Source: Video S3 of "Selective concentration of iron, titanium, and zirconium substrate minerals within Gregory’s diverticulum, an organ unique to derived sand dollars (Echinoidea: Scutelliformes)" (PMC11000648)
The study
Many juvenile sand dollars carry sand grains from the substrate in Gregory's diverticulum, a blind-ending, branched tube attached to the rectum. The authors identify the minerals in this organ and in the substrate with optical, X-ray and electron-microscope methods, and also watch living animals handling grains.

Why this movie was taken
It is one of two close-up movies of the peristome (the mouth opening) of a living juvenile Echinarachnius parma, filmed from below through a glass-bottom dish, so the oral side is seen. The paper says that buccal tube feet and oral spines surround the mouth and handle grains; neither these parts nor the minerals are labelled in the frames. No stain or marker is mentioned; it is a single colour view. No scale bar, clock or frame interval is given, and many frames are duplicates.

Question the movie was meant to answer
What happens to mineral grains at the mouth, and how do the tube feet and spines around it act on them?

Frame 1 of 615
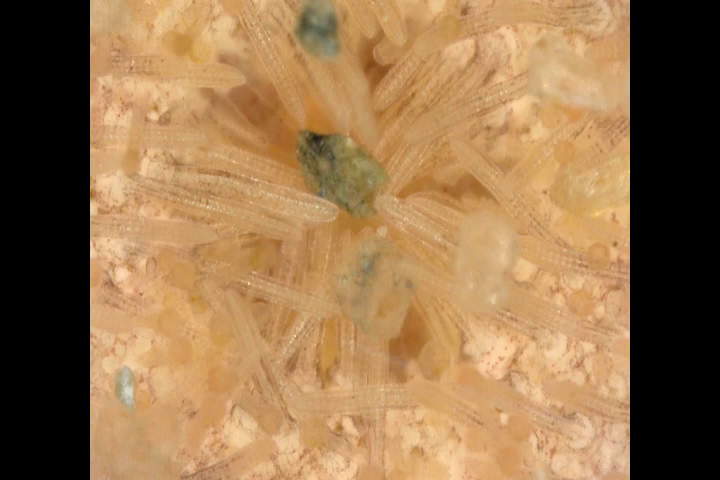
The juvenile sand dollar is seen from its oral side, with a ring of spines around the peristome converging on the mouth. Each spine is a ridged rod of porous calcite covered by thin skin. In echinoids generally, it swivels on a ball-and-socket joint, driven by muscle and held in place by a collagen "catch" ligament that can stiffen. The small rounded knobs among the spines and over the pale test plates are probably tube foot tips; tube feet extend hydraulically through the water vascular system, and can feel, taste and stick to particles. Inside the mouth, normally hidden, lies Aristotle's lantern, the five-toothed jaw. Swallowed grains would have to pass through the gut to reach Gregory's diverticulum, so the mouth is the first place where grains could be selected or refused.

At the start, one dark, angular grain sits over the centre of the spine ring, with spine tips touching or nearly touching it from several sides, which suggests the spines are cradling it. Other dark and translucent grains lie around it, several blurred and so at a different depth, probably nearer the glass. One frame cannot show whether the central grain is being drawn in, held or expelled, and no teeth are identifiable yet.

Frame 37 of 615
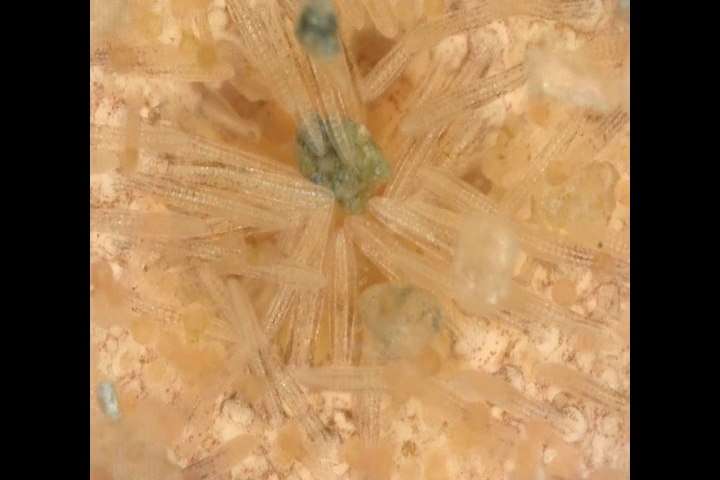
The peristomial spines are treating two grains differently: they close around the dark one at the mouth while a translucent one shifts outward. The translucent grain turns and moves away from the mouth early in the interval, then almost stops. Spines next to it swing their tips in toward the lower edge of the dark grain, so they probably levered or brushed it aside, although a hidden tube foot could also have pulled it.

Later, two spines from the opposite side swing across the dark grain and end with their tips over its outer face, on the side toward the glass. The grain barely moves, so this is spine movement around a held object. Muscles at the spine bases probably drive these separate swings, and the new position could press the grain inward or keep it from slipping out. That strengthens the cradling interpretation, but ingestion is not shown: the grain has not visibly sunk into the mouth, and no teeth are identifiable.

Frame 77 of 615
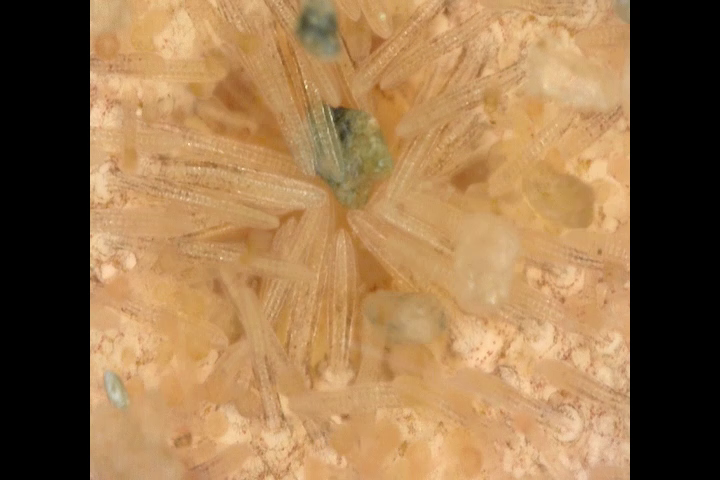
The peristomial spines are adjusting their grip on the dark grain without swallowing or releasing it. The two spines lying across its outer face sweep sideways in step, early to midway through the interval, and settle along one flank. Meanwhile the spines on the other sides keep their tips close to its lower edge. The grain shifts only slightly, and a darker facet is exposed along its upper edge, so it may have tilted a little as well as being uncovered. Small, opposed pushes from muscles at the spine bases would turn a grain this way. The sideways sweep argues against those two spines simply pressing it steadily inward.

Farther out, a translucent grain beside the spine ring turns to show a narrower outline while hardly changing place, and another on the test later turns too. Grain handling therefore extends beyond the mouth. Tube feet could be rolling these grains, but nearby spines also move, and no attachment is clearly visible.

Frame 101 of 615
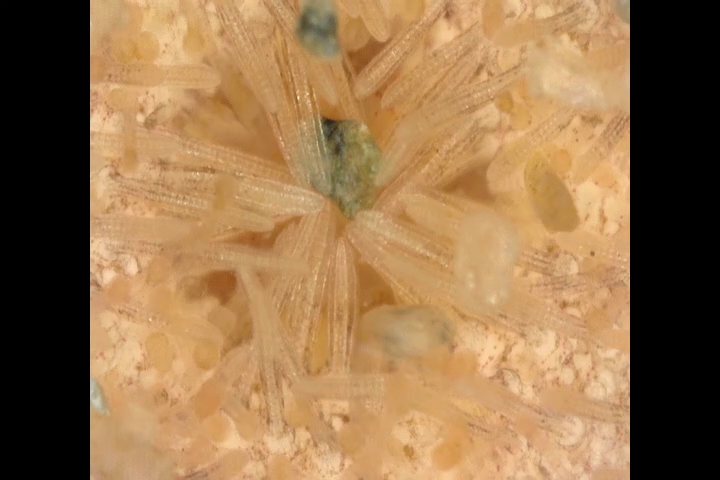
The peristomial spines are tightening their hold on the dark grain by adding contact on the flank that had been freer. The pair along one side stays in place, while a spine from the opposite side brings its tip over the grain's edge in the second half of the interval, and another closes on its lower corner. Opposing contacts like these could pin the grain or rotate it slightly; its exposed face looks narrower, though the overlapping spines account for part of that. It creeps toward the centre of the spine ring, but neighbouring spines and test shift slightly the same way, so this is weak evidence for ingestion.

On the test beside the ring, a translucent grain turns progressively to show a narrow oval outline. A rounded knob overlaps one end, so a tube foot is now a plausible handler, with adhesion still unproven. Two other grains move outward, the smaller one most clearly, perhaps carried off by hidden tube feet or spines.

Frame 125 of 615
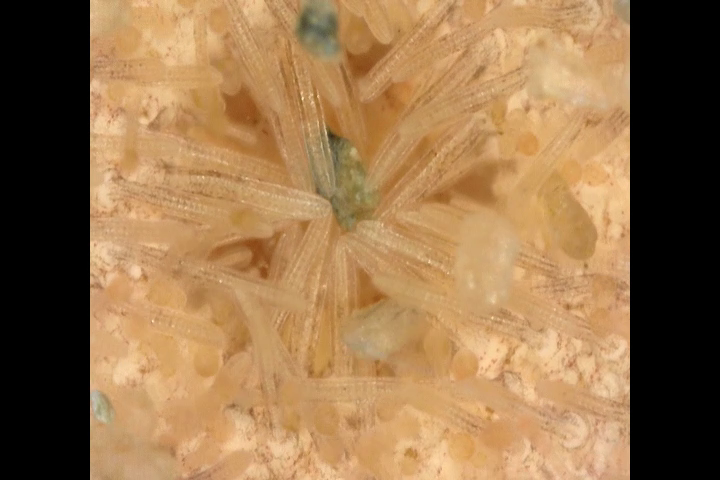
The peristomial spines are now letting the dark grain slide, or moving it, toward the point where their tips converge. The grain barely moves at first, then late in the interval both its upper and lower edges shift toward that centre. Most neighbouring spines shift less, so this is better evidence of real grain movement than the earlier creep. The spine at its lower corner gives way slightly while the pair on its flank covers more of it, as expected if some spines push while others yield. Hidden buccal tube feet could instead be pulling from beneath. The exposed face is smaller, through overlap and perhaps tilting or sinking, but swallowing is not shown.

Outside the ring, a translucent grain turns broad-side on, then shifts sideways and turns again as a spine swings across its edge, so spines probably help roll grains there too. The oval grain on the test keeps moving outward; by the end a spine lies close to it, so tube foot transport remains unproven.

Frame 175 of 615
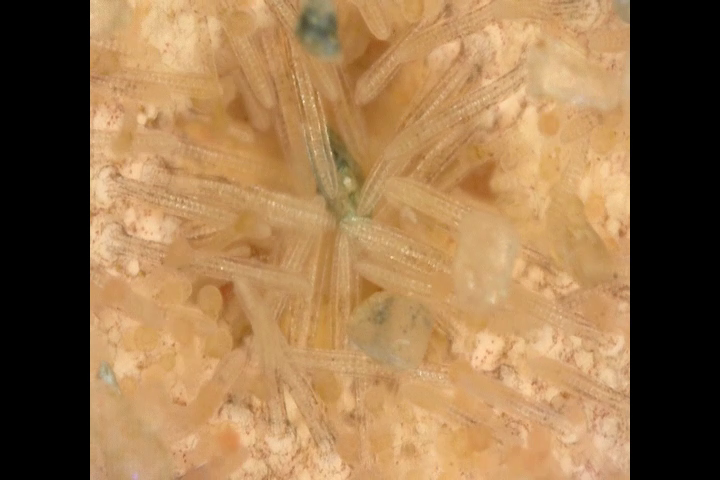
The peristomial spines are closing around the dark grain and probably working its lower end inward between their tips. Spines on the side opposite the flanking pair advance stepwise over its free edge, so its exposed face shrinks to a narrow strip. Overlap is not the whole cause: a pale patch on that face, if it is the same patch throughout, travels steadily toward the convergence point, while the grain's far end hardly moves. Tilting or rolling between opposed spines would explain this best. Spines probably do the pushing, though buccal tube feet could be pulling from beneath. The focal plane also shifts toward the test late on, so the grain's depth remains uncertain; entry into the mouth and contact with teeth are not shown.

Outside the ring, a translucent grain turns broad-face toward the glass, mostly in the first half, and then stays near the spines. It is still being rolled rather than brought in alongside the dark grain, with no clear tube foot attachment.

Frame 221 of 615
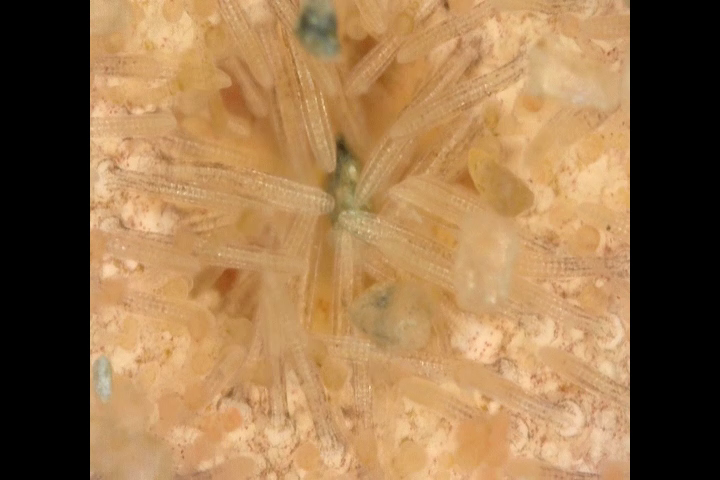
The peristome is now running two grain movements at once: the spines loosen their hold on the dark grain while a second grain is brought in from the test. That olive, rounded grain travels quickly toward the spine ring in the first half, then slows and settles beside the spines. It also comes into sharper focus, so it has probably been lifted off the glass side toward the test. No spine visibly sweeps it along, but rounded knobs cluster and shift near its leading end. This favours tube feet passing it inward, by adhesion or by pulling from the far side, though attachment is still not resolved.

The spines hold the dark grain almost still until late, when the flanking pair and the spine opposite draw their tips back. Its lower end stays at the convergence point and it has not gone in. Even with its flank cleared, the upper part of the grain stays a narrow strip with tissue visible on both sides, so the spines really have turned it edge-on rather than merely covered it. They now slacken around that pose, so handling looks like repeated gripping and release rather than a steady push inward.

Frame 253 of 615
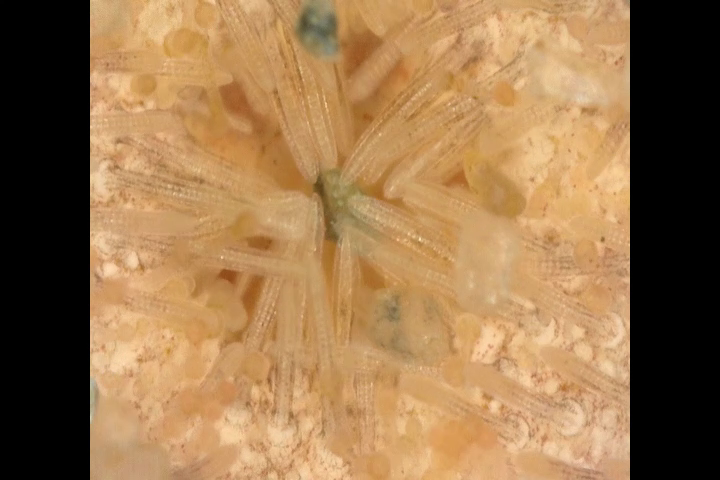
The peristomial spines have re-seated the dark grain with a quick turn, again without swallowing it. Early in the interval its tapered outer end drops toward the convergence point, and a broader, pitted green face comes into view with a dark side facet beside it. Spines behind that end advance their tips as it moves, so they probably pushed it over, though buccal tube feet pulling from beneath remain possible. The grain then stays almost still while the spines change places around it: the flanking pair backs off, a slender spine tip lies along the vacated side, and late on the opposite spine draws back, uncovering the lower end. Staggering contacts this way would let the ring reposition a grain without dropping it.

The larger translucent grain beside the ring turns and drifts outward, away from the mouth. The olive grain's inward trip has stalled; it edges only slightly closer, late, with rounded knobs, probably tube feet, overlapping its edge.

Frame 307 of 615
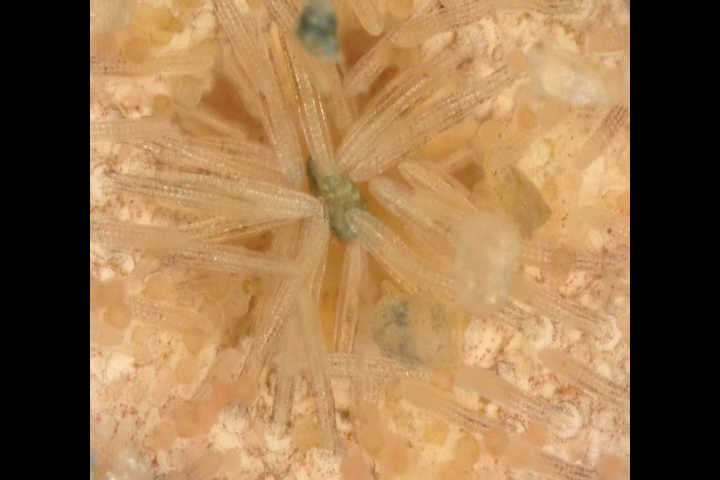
The peristomial spines are exchanging their hold on the dark grain again, while the grain stays near where it was re-seated. Spines on the side of the dark facet advance early, closing over that flank and mostly hiding the slender tip that had lain there, then keep contact. Late in the interval, the upper flanking spines spread apart and a spine opposite slides toward the grain's lower end, uncovering more of the pitted face and a dark upper end. The same pits remain recognisable, so this is mainly uncovering, perhaps with a slight tilt. With some contacts held as others release, muscles at separate spine bases could shift the grip without losing the grain; hidden buccal tube feet may also steady it.

The olive grain has reversed: it turns and edges outward, mostly late, as spines beside it change position. Its arrival therefore did not commit it to the mouth, although whether spines or tube feet moved it remains unclear. Swallowing is still not shown.

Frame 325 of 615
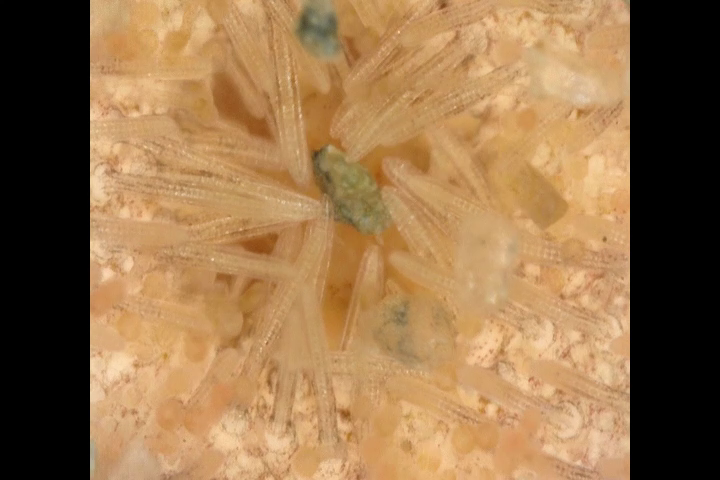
The peristomial spines first swap contacts on the dark grain, then open abruptly and leave most of it uncovered at the mouth. On the side toward the olive grain, one spine slides off the lower end while its neighbour advances onto the flank, a hand-over like those before. Right at the end, the upper spines swing apart and their tips clear the grain, exposing its whole pitted face and a pale upper facet, while the spines toward the olive grain swing back too. Several spine bases apparently released almost together, within two or three successive recorded images, unlike the earlier staggered exchanges.

The grain shifts and turns only slightly as the ring opens, so those upper contacts were not essential for holding it. Spines still touching its flanks probably support it, perhaps with hidden buccal tube feet. It shows no sinking into the mouth, and no teeth are identifiable, so this could precede either rejection or another grip. The olive grain turns and keeps moving outward.

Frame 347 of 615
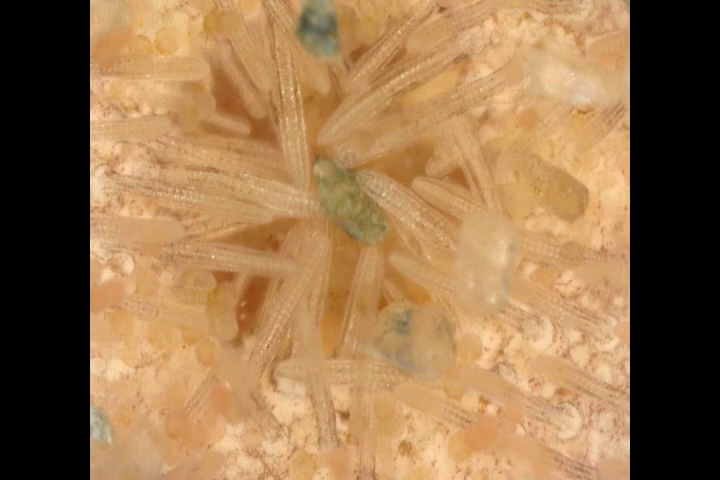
The peristomial spines follow the abrupt opening with a new grip on the dark grain, so that release did not lead to rejection. About a third of the way through, the upper spines swing back toward its upper end, and the grain rolls slightly, hiding its dark side facet while its pitted face stays toward the glass. Later, a spine on the side toward the olive grain advances its tip over the grain's upper flank, while the spine touching its opposite flank from below draws back. Contact has again passed between spines driven separately at their bases, probably with the grain pivoting between them. The grain's lower end moves only slightly; its softer detail could mean a small depth change, but swallowing is not shown and no teeth are identifiable.

The olive grain turns a broader pitted face toward the glass as it shifts farther outward, mostly around the time the upper spines swing. Tube feet could be rolling it from beneath, since no spine is clearly seen pushing it.

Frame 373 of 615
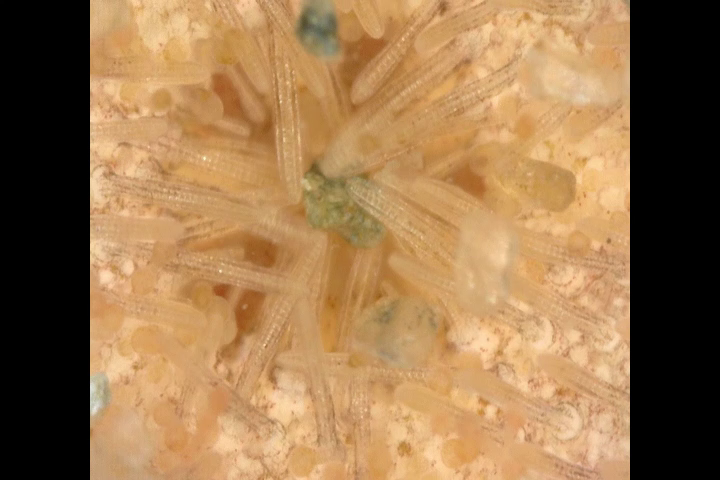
The peristomial spines are rolling the dark grain in place again. Early in the interval, the upper spines swing their tips down onto its upper end, and the grain turns to show a broader, more sharply pitted face with a pale corner. Its upper end shifts sideways while its lower end hardly moves, as expected if the spines lever it about a lower contact, with muscles at their bases supplying the push. The spine on the flank toward the olive grain keeps its tip over the edge and a neighbour later swings in beside it, while the spines on the opposite flank slip away late, uncovering that side. A rounded disc among the upper spines, probably a tube foot tip, lies close to the grain without clear attachment.

The olive grain edges back toward the ring, so its outward drift was not a final rejection. The large translucent grain with dark patches also turns and shifts inward, mostly midway, with no clear spine sweep. Swallowing is still not shown.

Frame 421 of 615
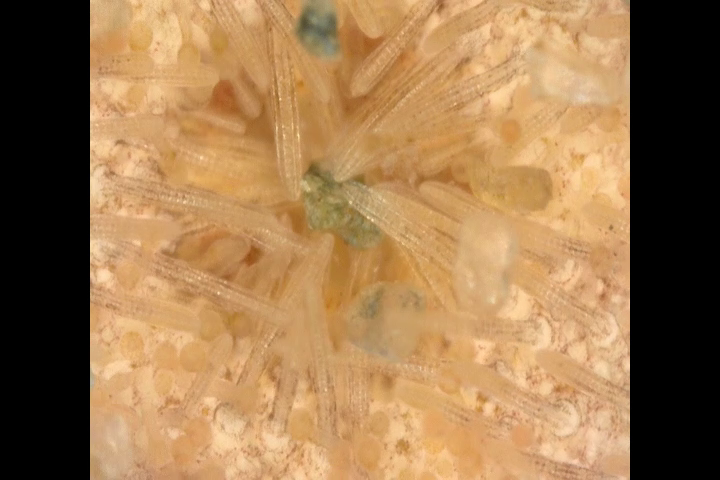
The peristomial spines are now holding the dark grain nearly still while the ring around it is rearranged. The upper spines exchange places early and end with narrower tips against its upper end, and the spine on the olive grain's side keeps its tip over the flank. The same pitted face stays toward the glass, so this is grip without rolling or sinking; swallowing is still not shown.

The larger response is outside that grip. On the side opposite the olive grain, a spine lying outward swings toward the mouth about midway and joins those near the grain's lower end, while rounded tips, tube feet or spines, fill the gap behind. Muscle at its base probably drove the swing, adding a reserve contact that has not visibly moved the grain.

The olive grain creeps inward and turns. The patchy translucent grain also edges inward before a spine sweeps across its outer face late on, so that spine cannot have started the movement; hidden tube feet remain plausible.

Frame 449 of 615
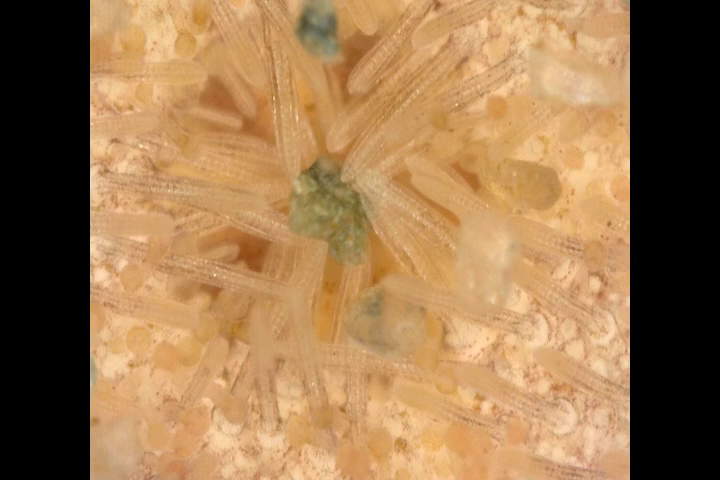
The peristomial spines have loosened their grip on the dark grain and let it roll, without swallowing or dropping it. The spine on the olive grain's side wavers over the flank, lifting out of focus and returning, before sliding to the grain's edge in the second half. Meanwhile the upper spines part. The grain's lower end swings toward the opposite flank, its upper end stays close to where it was, and a broader pitted face appears, partly through uncovering. This resembles a pivot about the upper contacts. Spine muscles probably supply the push, perhaps with hidden buccal tube feet pulling, and the spine tip below may act as a stop. The grain looks sharper, but its depth remains uncertain, and no sinking or teeth are identifiable.

The olive grain turns back outward, mostly late, so its inward creep did not last. Beside the ring, a spine slides its tip along the patchy translucent grain's edge as the grain turns slightly, so that spine may now be helping to turn it, even though it could not have started the earlier inward movement.

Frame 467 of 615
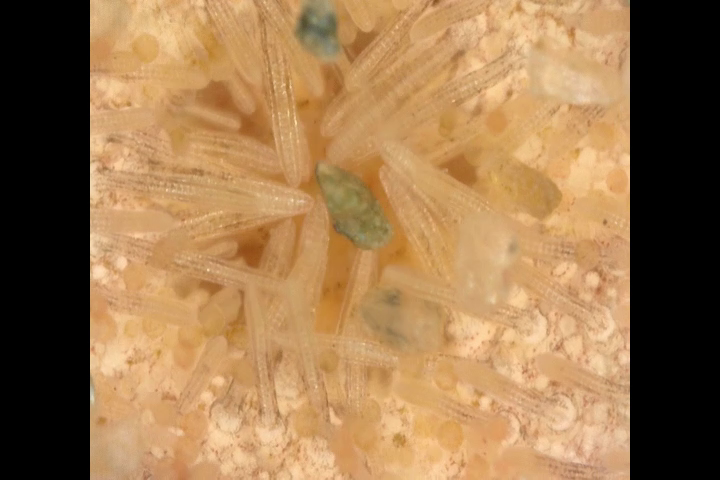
The peristomial spines have rolled the dark grain onto a narrow side, then opened around it without dropping it. The turn is fast and comes early: the broad pitted face gives way to a spindle-shaped outline about half as wide and just as long, no longer hidden by spines, so the narrowing is real rotation. The upper end stays near its place while the lower end swings toward the olive grain's side. The spine on the opposite flank follows, passing through blur before its tip comes into focus close to the grain, so it may have pushed the grain over.

Later, the spines on the olive grain's side draw back, and an upper spine retracts at the end. The grain hardly moves despite so few visible contacts, which favours support from the mouth side, hidden behind it: perhaps buccal tube feet, the mouth margin or deeper spines, though none is resolved. A grain turned edge-on might enter more easily, but swallowing is not shown and no teeth are identifiable.

The patchy translucent grain turns and shifts outward late, reversing its inward movement; the olive grain only turns slightly.

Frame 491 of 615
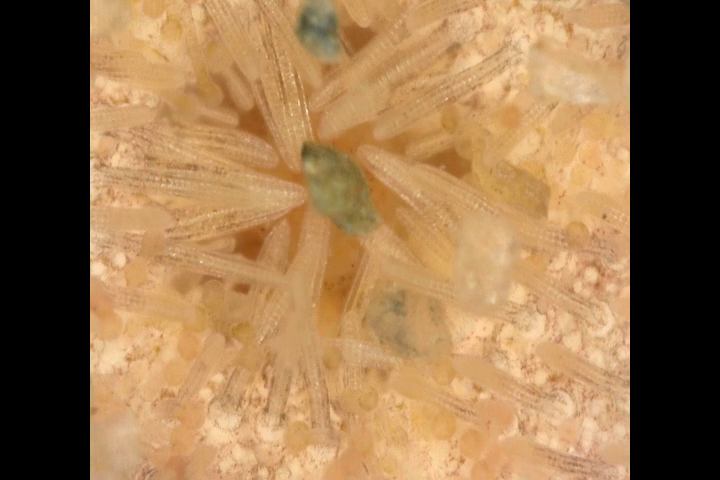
The peristomial spines and whatever supports the dark grain from the mouth side are shifting it across the mouth, away from the olive grain's side, then rolling it partly back to a broader face. The grain slides early until its flank lies against the spine tip opposite, which gives way slightly. Spines on the olive grain's side swing in after this shift begins, while a gap still separates them from the grain, so they probably follow it rather than start the movement. That favours buccal tube feet or a spine hidden behind the grain. The grain then creeps more slowly, and at the end its upper end moves outward from the ring as the upper spines beside it draw back and another spine tip reaches its lower end.

The pigment-flecked tissue in the gap beside the grain is probably peristomial membrane. The edge-on pose has not led to entry: no sinking into the mouth or teeth are seen. The olive grain edges inward again, and the patchy one drifts slightly outward.

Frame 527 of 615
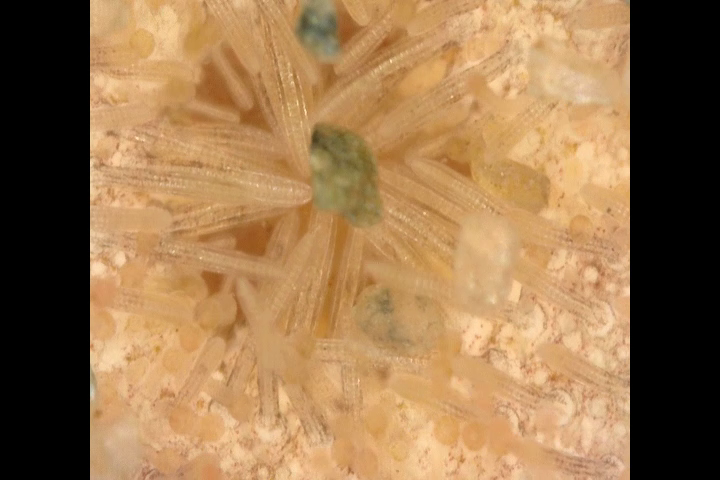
The peristomial spines open around the dark grain, then close in again as it rolls back to a broad face, so it is still being turned rather than swallowed. In the first half it narrows slightly while the upper spines and those on the olive grain's side shift their tips, leaving peristomial tissue exposed beside it. It then stays nearly still as spines gather along its lower flank.

The roll comes late. The upper spines swing back in, spines beneath the lower end converge across the membrane gap, and the grain moves outward past its upper contacts, exposing a rough, dark upper facet. The spine tip on the opposite flank follows its edge. This timing fits spines levering it from several sides more closely than the previous shift did, although hidden buccal tube feet could still be turning it. No teeth or sinking are seen.

The patchy translucent grain edges inward again, with a spine lying over its margin. The olive grain barely moves; it is mainly uncovered.

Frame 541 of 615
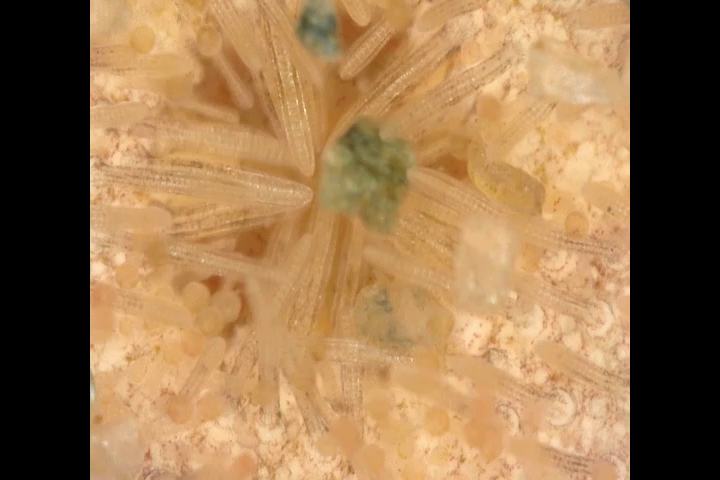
The peristome is rolling the dark grain broad-face toward the glass and shifting it off the convergence point, toward the olive grain's side. The grain turns slowly at first, then moves quickly at the end, showing a rough, lobed outline; its visible area grows by about two thirds as it slides over spines on that side. The two spines on the opposite flank keep their tips nearly in place while a gap opens between them and the grain, so they are not driving this last shift. Spines or buccal tube feet hidden behind it more likely push or drag it. The grain now lies across spines on the glass side and softens while other tips stay sharp, suggesting that it has sunk away from the mouth, toward the glass. The spines therefore no longer enclose it from outside, and this could begin a rejection, though earlier shifts reversed.

The upper spines part, exposing pigment-flecked tissue, probably peristomial membrane. Across the ring, rounded knobs, probably tube foot tips, gather in a gap between spines without touching the grain. The olive grain turns to a narrower outline; the patchy one hardly moves.

